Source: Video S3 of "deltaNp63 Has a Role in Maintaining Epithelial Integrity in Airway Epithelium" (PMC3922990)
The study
The authors use VA10, a human bronchial epithelial cell line with basal cell characteristics, reduce p63 with a lentiviral shRNA, and compare these cells (VA10 p63kd) with cells given a scrambled hairpin (VA10 Scr) in several culture assays.

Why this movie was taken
It is the p63-knockdown example from the wound healing assay; a separate movie shows the scrambled control. Cells were grown to confluence in 2-well chamber slides and the monolayer was scratched with a P200 pipette tip. Live imaging was done on a Leica DMI6000B inverted microscope with an incubation chamber and CO2 control. This is a single panel of unlabelled cells in grey transmitted light, with no fluorescent marker. At the start, the cell-free scratch runs across the field between two cell sheets. The methods state one image every 2 min; the printed clock (h:min:s) runs from 00:00:00 to 09:01:39 in the last usable frame. No scale is given.

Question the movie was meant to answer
How do p63-knockdown bronchial cells behave after a scratch wound, and does the gap change over time, and how fast?

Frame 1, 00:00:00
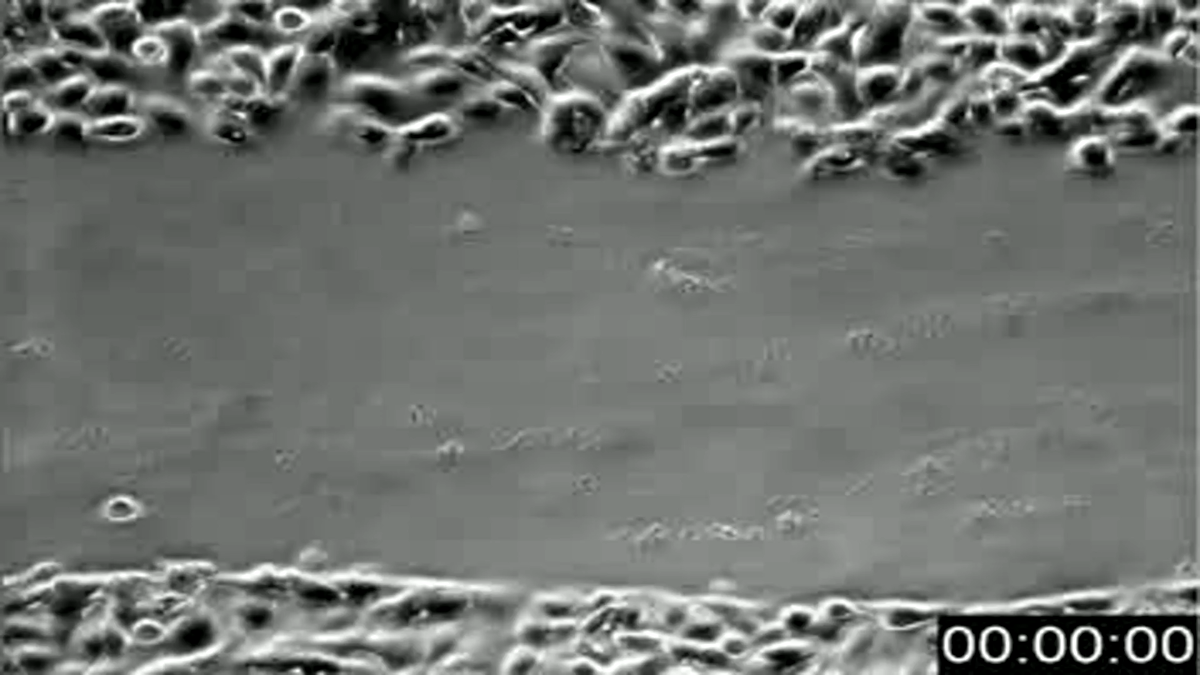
These bronchial epithelial cells have just lost their neighbours along a strip, and nothing in this frame shows that they have begun to repair it. In the airway, basal cells anchor the epithelium to its matrix and act as progenitors. When the layer is breached, cells at the edge normally flatten, push out actin-driven lamellipodia and grip the substrate through integrins, while cadherin junctions let them pull the rows behind. p63 is the basal-cell transcription factor, and in other epithelia it supports adhesion genes and proliferation. The experiment asks whether cells with reduced p63 can still mount this response, and how fast. Over about nine hours, closure would probably depend more on migration and spreading than on division.

The gap takes up nearly two-thirds of the field's height and holds only a lone rounded cell and scattered residue, probably torn cell fragments left by the tip. The two margins differ: one is ragged, with compact, rounded cells that have probably recoiled or been damaged, whereas the other ends in a smooth, continuous rim, perhaps an edge pulled taut or slightly folded. Neither shows clear broad lamellipodia, though very thin ones could escape detection in transmitted light. Any effect of p63 loss can be judged only against the scrambled control.

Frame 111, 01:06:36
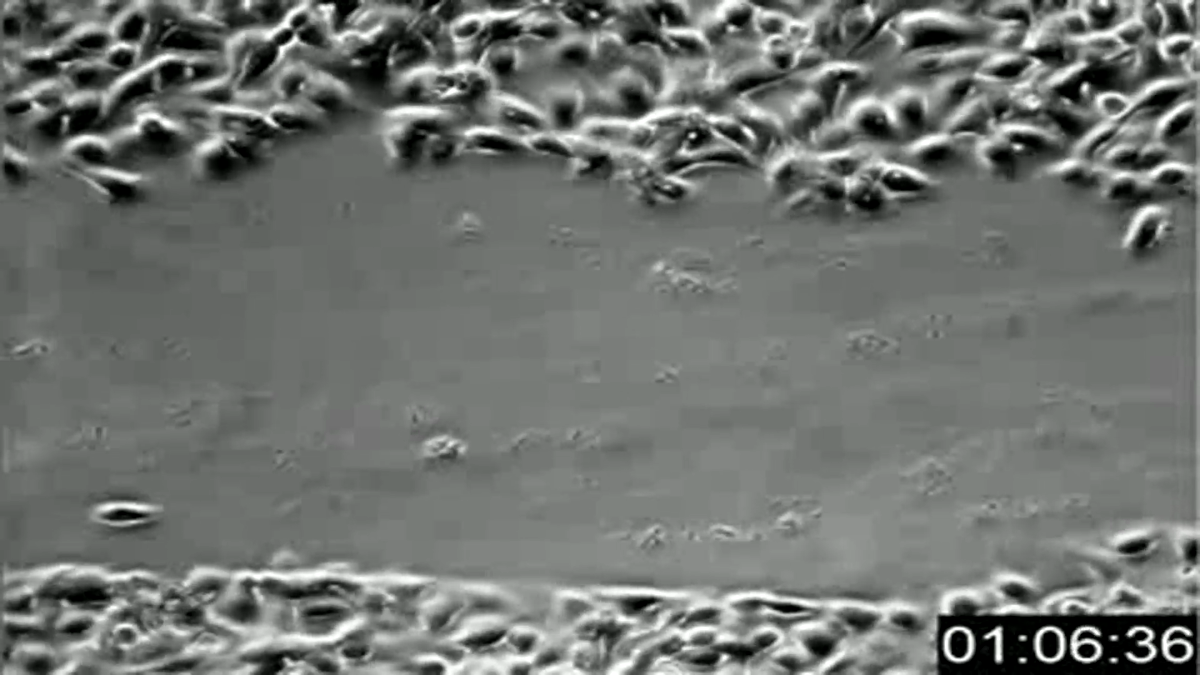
The knockdown cells have begun to repair the wound, but so far the response is local and more like single-cell crawling than a sheet advancing. Cells along the ragged margin have changed from compact to more elongated, regripping the substrate, and parts of that edge have moved slightly into the gap while a notch between them lags. One cell has left this margin: it stretched out parallel to the wound by about 43 min, then shortened and turned toward the open space by 56 min, probably by releasing its adhesions and rebuilding its actin front in a new direction. The isolated cell in the gap has spread into a spindle without travelling, so it is alive and attached.

The smooth rim has barely moved except at one end, where a few cells now emerge past it, which fits a taut or folded edge restraining its neighbours. The gap remains wide. Loose cohesion could reflect p63 loss or scratch damage; the control must decide.

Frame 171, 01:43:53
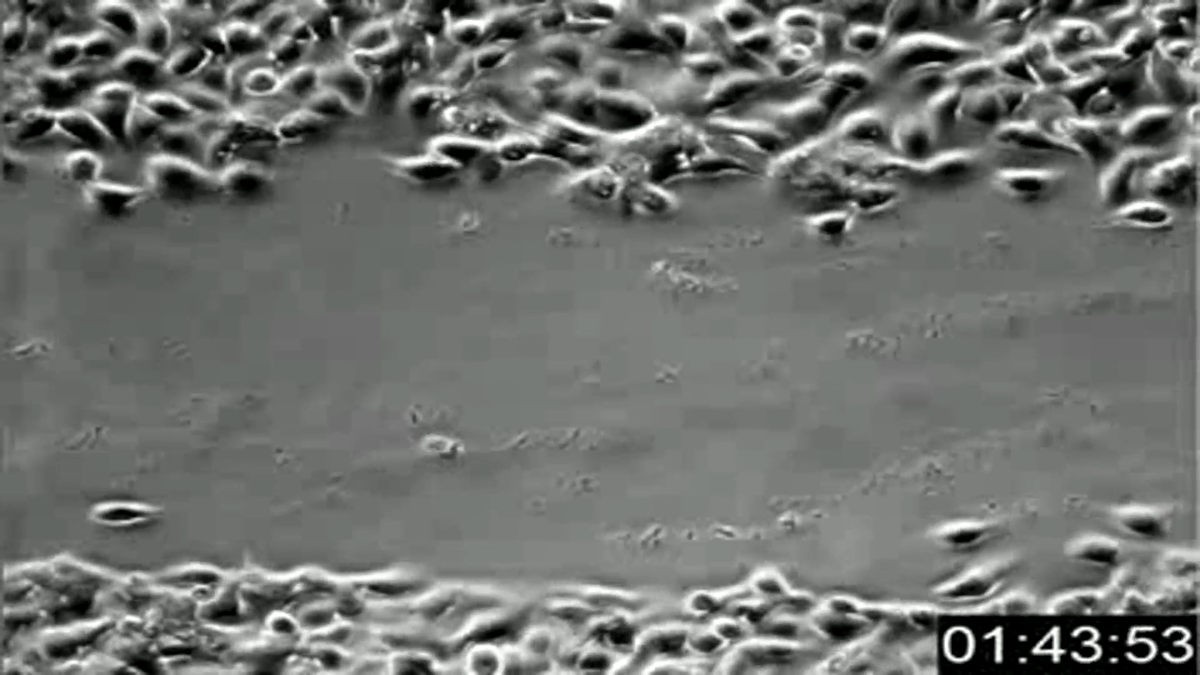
The knockdown cells at both margins are now sending single cells forward, but they crawl in short bouts with poor direction, so the gap has narrowed only slightly. The cell that left the ragged margin stretched parallel to the wound again by about 1 h 31 min, then shortened with little net advance, while cells behind it closed up. It is probably extending and retracting without a stable actin front. A second cell nearby rounded, separated from its neighbours by about 1 h 37 min, and flattened along the edge.

At one end of the smooth margin, several cells have spread into the gap as separate spindles. The rest of that rim has lost some of its taut, straight outline, and one cell now bulges from it, so the restraint suggested earlier may be easing as edge cells regrip the substrate. The isolated cell in the gap has barely moved, so free space alone is not driving sustained migration there. Whether this weak cohesion reflects p63 loss still needs the control.

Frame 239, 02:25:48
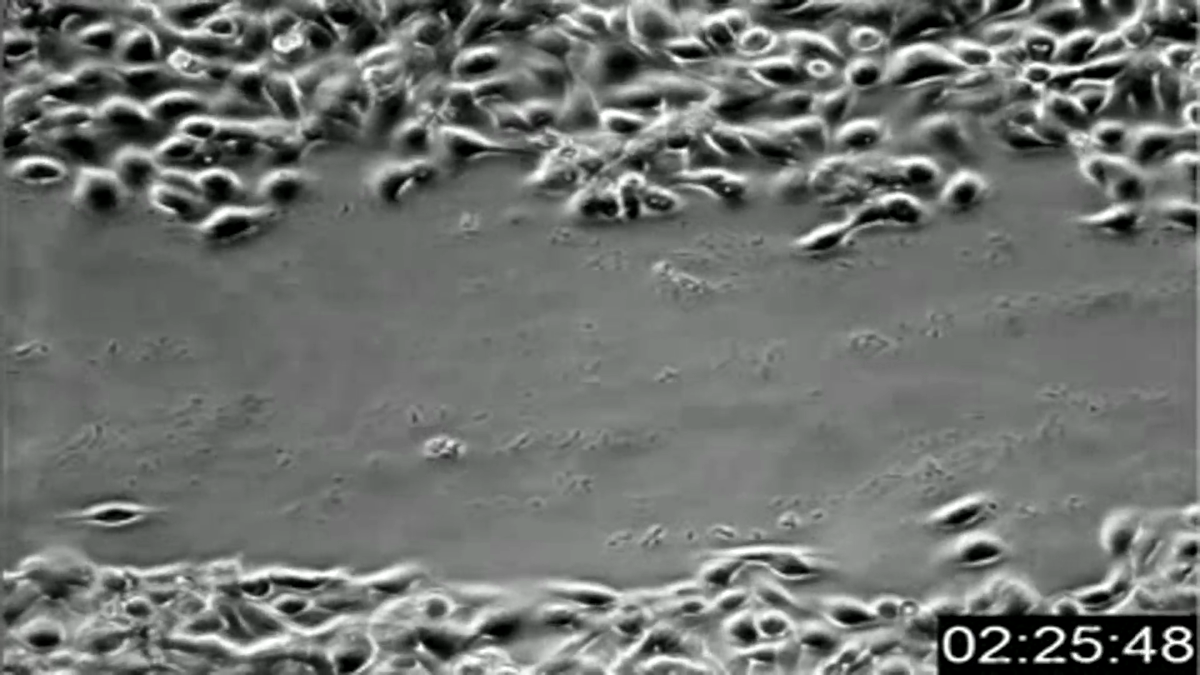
The knockdown cells at the ragged margin are still gaining ground in small, separate steps, so the gap remains wide. Beside the notch, one edge cell stretched parallel to the wound by about 2 h 05 min, then shortened slightly farther out while others filled in behind it. This suggests that extension along the edge is followed by partial release and re-anchoring. Its neighbour rounded up by about 2 h 12 min, and two closely packed bodies lie near there soon after; division is possible, but overlapping cells would look similar. Farther along, a front cell stays linked to a follower as both extend into the gap, so some cell–cell contact survives.

On the smooth margin, the bulging cell flattened along the rim instead of crossing it, so the easing of restraint suggested earlier is only local. At the end already spreading, a second spindle moved clear of the sheet. The isolated cell lengthened slightly without travelling, consistent with weak front–rear polarity.

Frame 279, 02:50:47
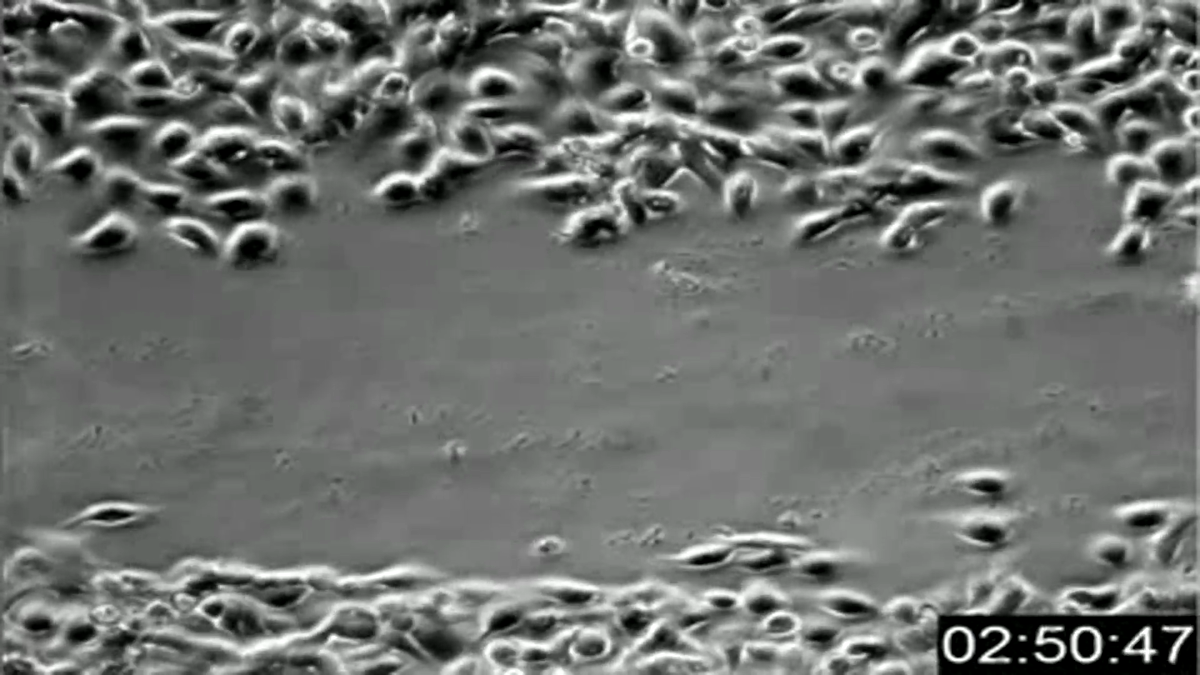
The knockdown cells at the ragged margin made their clearest forward step so far, still as individuals. Near one end, three front cells advanced directly into the gap by about a cell length or less, and bare spaces opened between them and the row behind. Their junctions therefore probably transmit little pull to followers. The leading cell lay along the edge, turned obliquely by about 2 h 35 min, then rounded up farther out by 2 h 47 min; it may be releasing adhesions or entering mitosis, but no division is visible. The linked pair did not keep its leader–follower order: the front cell shortened by 2 h 35 min, and two bodies now sit side by side.

On the smooth margin, the arched bulge has resolved into several spindles, so it was probably more than one cell. The two cells already clear of the sheet moved farther out, while the isolated spindle stayed put. A fragment drifting steadily toward this margin is probably loosened debris, not a crawling cell. The gap remains wide.

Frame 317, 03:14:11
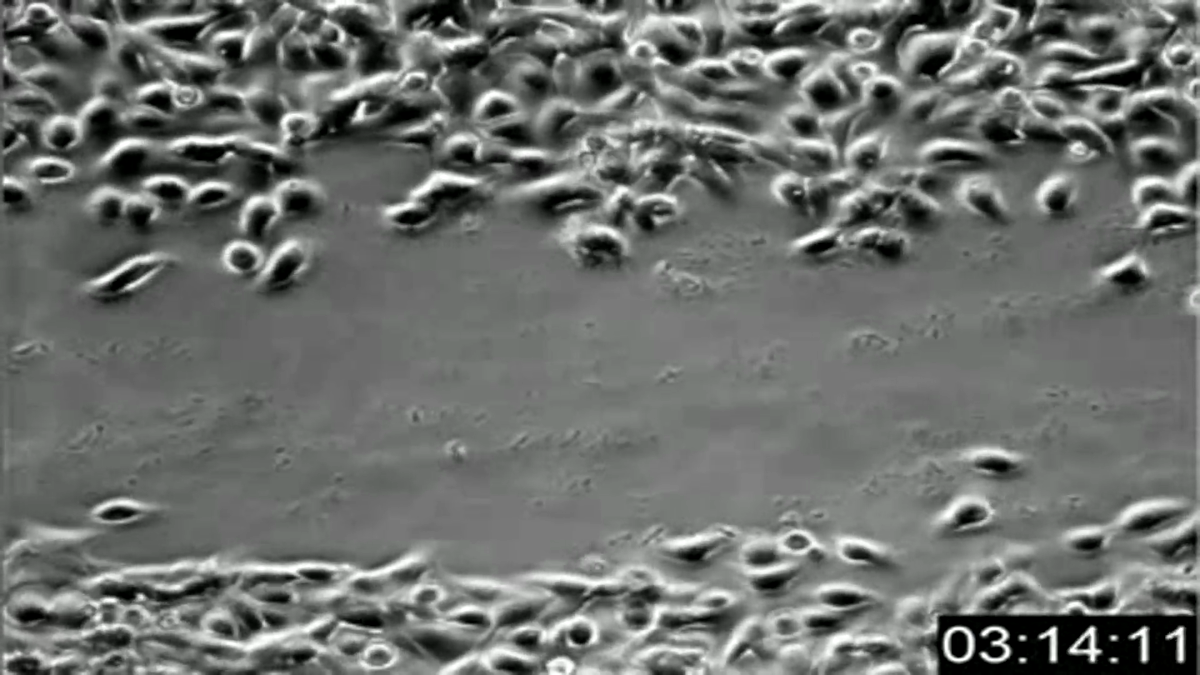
The knockdown cells keep invading as loosely coupled individuals, and the bare spaces behind them show that followers are still not drawn along in step. Among the three front cells at the ragged margin, the one that had rounded farthest out elongated again by about 3 h 00 min and moved slightly farther without dividing, so its rounding was probably release and re-anchoring rather than mitosis. Its spindle-shaped neighbour then rounded by 3 h 07 min and remains round; mitosis is possible there, but so is reduced adhesion. The third stretched obliquely into the gap. Beside the notch, a small linked group moved out and enlarged the bare space behind it.

At the far end of this margin, one cell crawled clear of the sheet, while others slid sideways along the edge, movement that closes little wound.

On the smooth margin, the arched group separated further, one member rounding. Deeper in that sheet, a rounded cell lengthened and gave two touching bodies by about 2 h 55 min, probably a division. The two detached cells advanced modestly, whereas the isolated spindle barely travelled. About a third of the original bare area is now covered.

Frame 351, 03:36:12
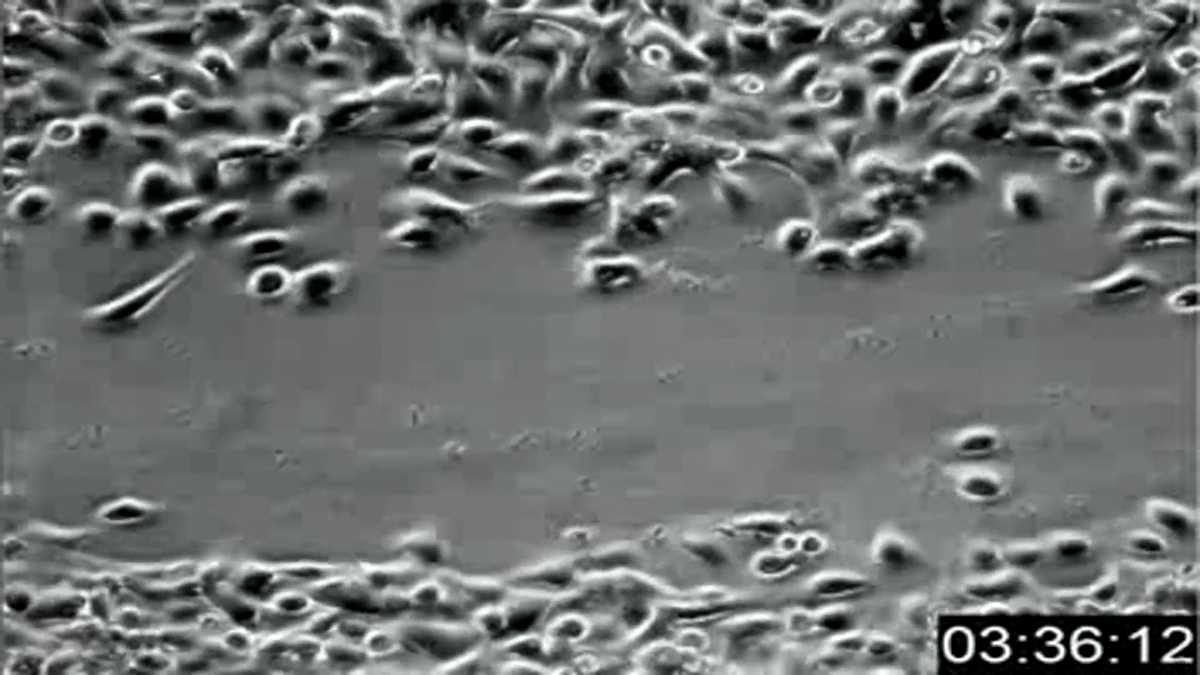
The knockdown cells are still invading as weakly coupled individuals, and one near the smooth margin has probably divided. The rounded member of the arched group stayed round until about 3 h 30 min, then gave way to two small, similar round bodies side by side by 3 h 32 min. That sequence suggests cytokinesis, although fragmentation of a dying cell is not excluded. At most it adds one cell here, so crawling still dominates.

At the ragged margin, the farthest spindle lengthened, its thin tail pointing back toward the sheet, probably because its rear adhesions release slowly. Its round neighbour moved slightly outward but did not divide, and the third front cell shortened beside it. A follower turned parallel to the wound and closed up behind them, so following is not wholly lost.

Of the two cells already clear of the smooth margin, the rear one nearly caught the front one. The isolated spindle stayed put, and the gap remains wide.

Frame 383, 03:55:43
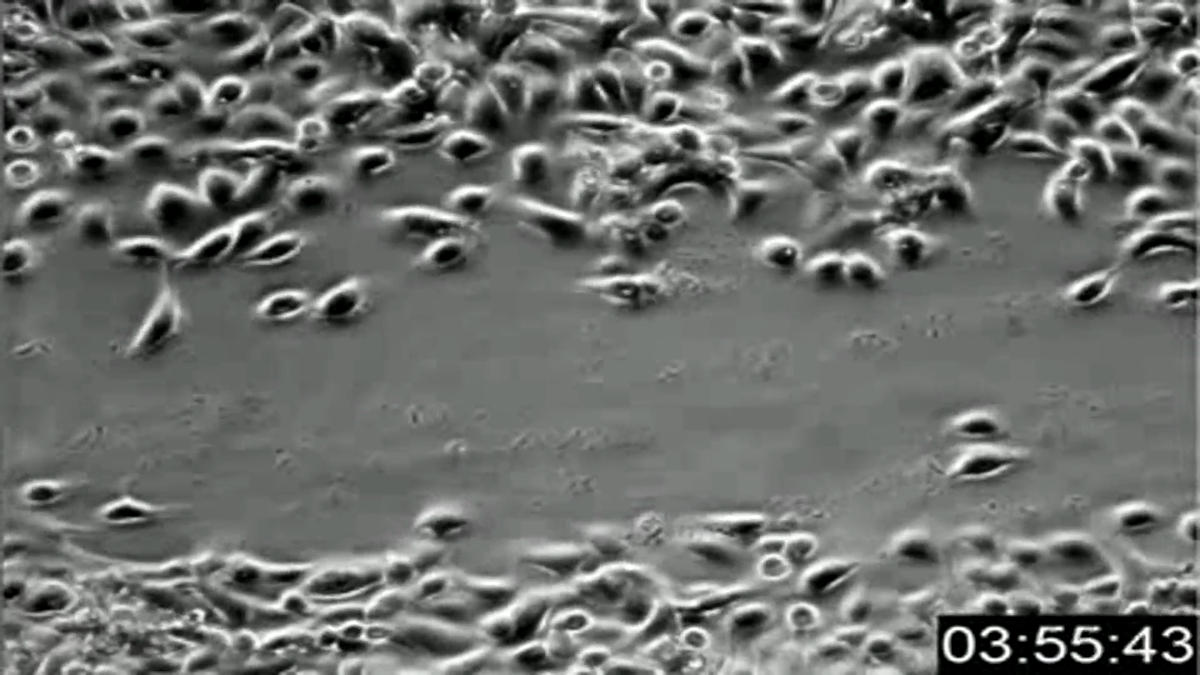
The knockdown cells are still advancing one by one, but some now crawl while tethered to followers, so cohesion is weak rather than absent. At the ragged margin, the farthest spindle's tail met the row behind by about 3 h 39 min; the nearest follower then rounded and stretched out in line with it as the leader's body swung and shortened. The tail, which I attributed to slow rear release, probably also adheres to that follower, although simple overlap is possible. A cell at the far end of this margin trails a similar link. The long-rounded neighbour flattened by 3 h 55 min without dividing, which argues against mitosis.

Along the smooth margin, a bulging cell crept clear of the rim, and another entered view travelling along the wound ahead of it. The two presumed daughters remain intact, favouring division over fragmentation. The two detached cells advanced modestly and the isolated spindle stayed put. These small steps add up: about 57% of the original bare area is left.

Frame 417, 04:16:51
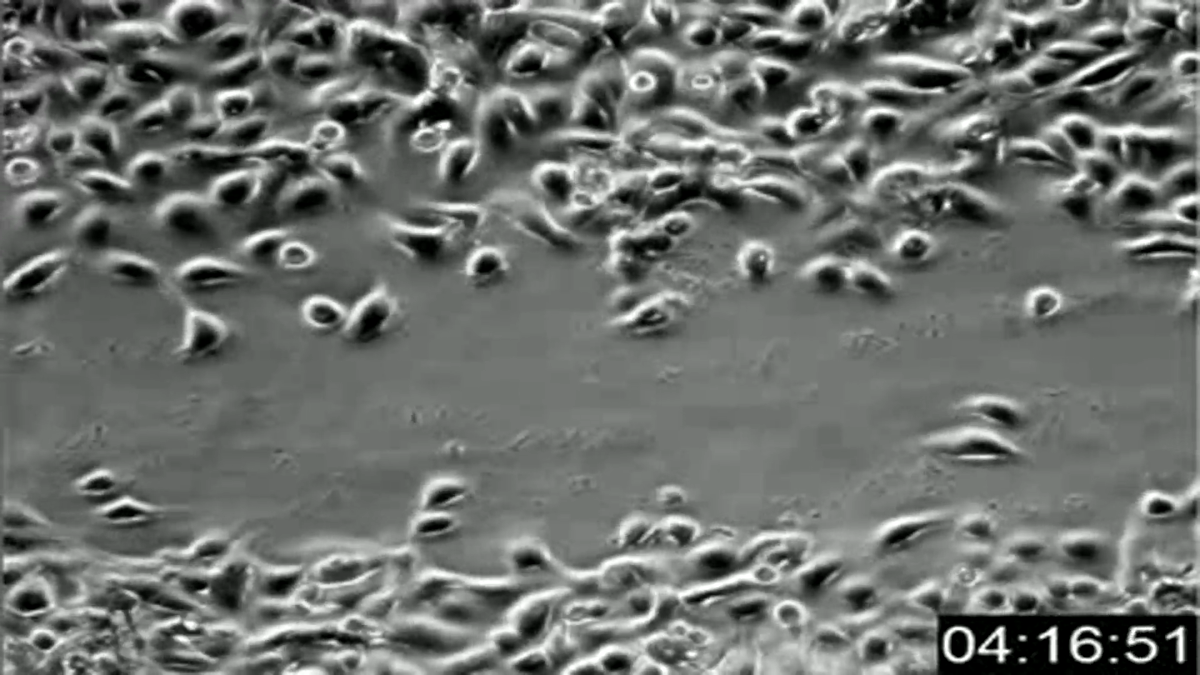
The knockdown cells keep changing shape more than they advance, as expected if new fronts and adhesions form but do not last. At the ragged margin, the tethered leader broadened from spindle to triangle and swung sideways along the wound. Its link to the row behind survived, so the tether may be limiting its outward movement, though a poorly aligned front would look similar. At the far end of this margin, the other tethered cell lost its link by about 4 h 02 min, rounded by 4 h 07 min and drifted along the edge; release did not send it forward. Several other front cells also rounded without visible division, so weakened grip is likelier than mitosis for most.

On the smooth margin, a second body appeared directly behind the bulging cell by about 4 h 13 min. Without prior rounding, it is probably a follower leaving the rim rather than a daughter. A spindle also emerged farther along. The two detached cells advanced modestly, and nearly half of the original bare area is now covered.

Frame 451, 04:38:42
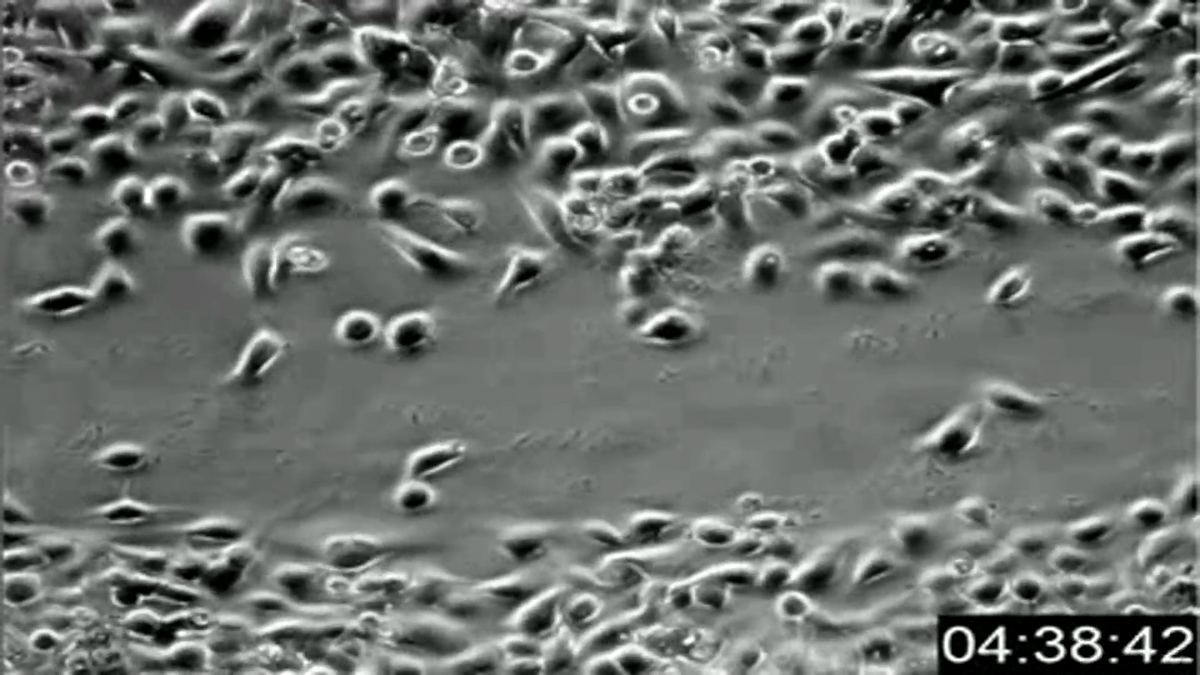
The knockdown cells made a modest net advance from both sides, mostly as freed individuals or touching pairs, while the sheets behind them barely followed. At the ragged margin, the tethered leader lost its link by about 4 h 25 min. It rounded into an oval, then elongated again and moved along the wound and slightly outward. The tether may have held it back somewhat, but its release brought no sustained outward run, so unstable polarity is probably also limiting. A rounded front cell re-spread into a wedge pointing into the gap without dividing, again favouring lost grip over mitosis. The two cells near the leader slid sideways together and both rounded. Within the sheet, another cell became bright and round by about 4 h 35 min, possibly entering mitosis.

On the smooth margin, a pair moved well clear of the rim while still touching, so some contact survives migration. The cell that had entered view along the wound passed the isolated spindle and moved outward, while the spindle, still where it began, did not follow; neighbours on the same substrate can differ widely in motility. The rim's remaining taut arcs have largely broken into separate cells, suggesting that the early restraint is fading.

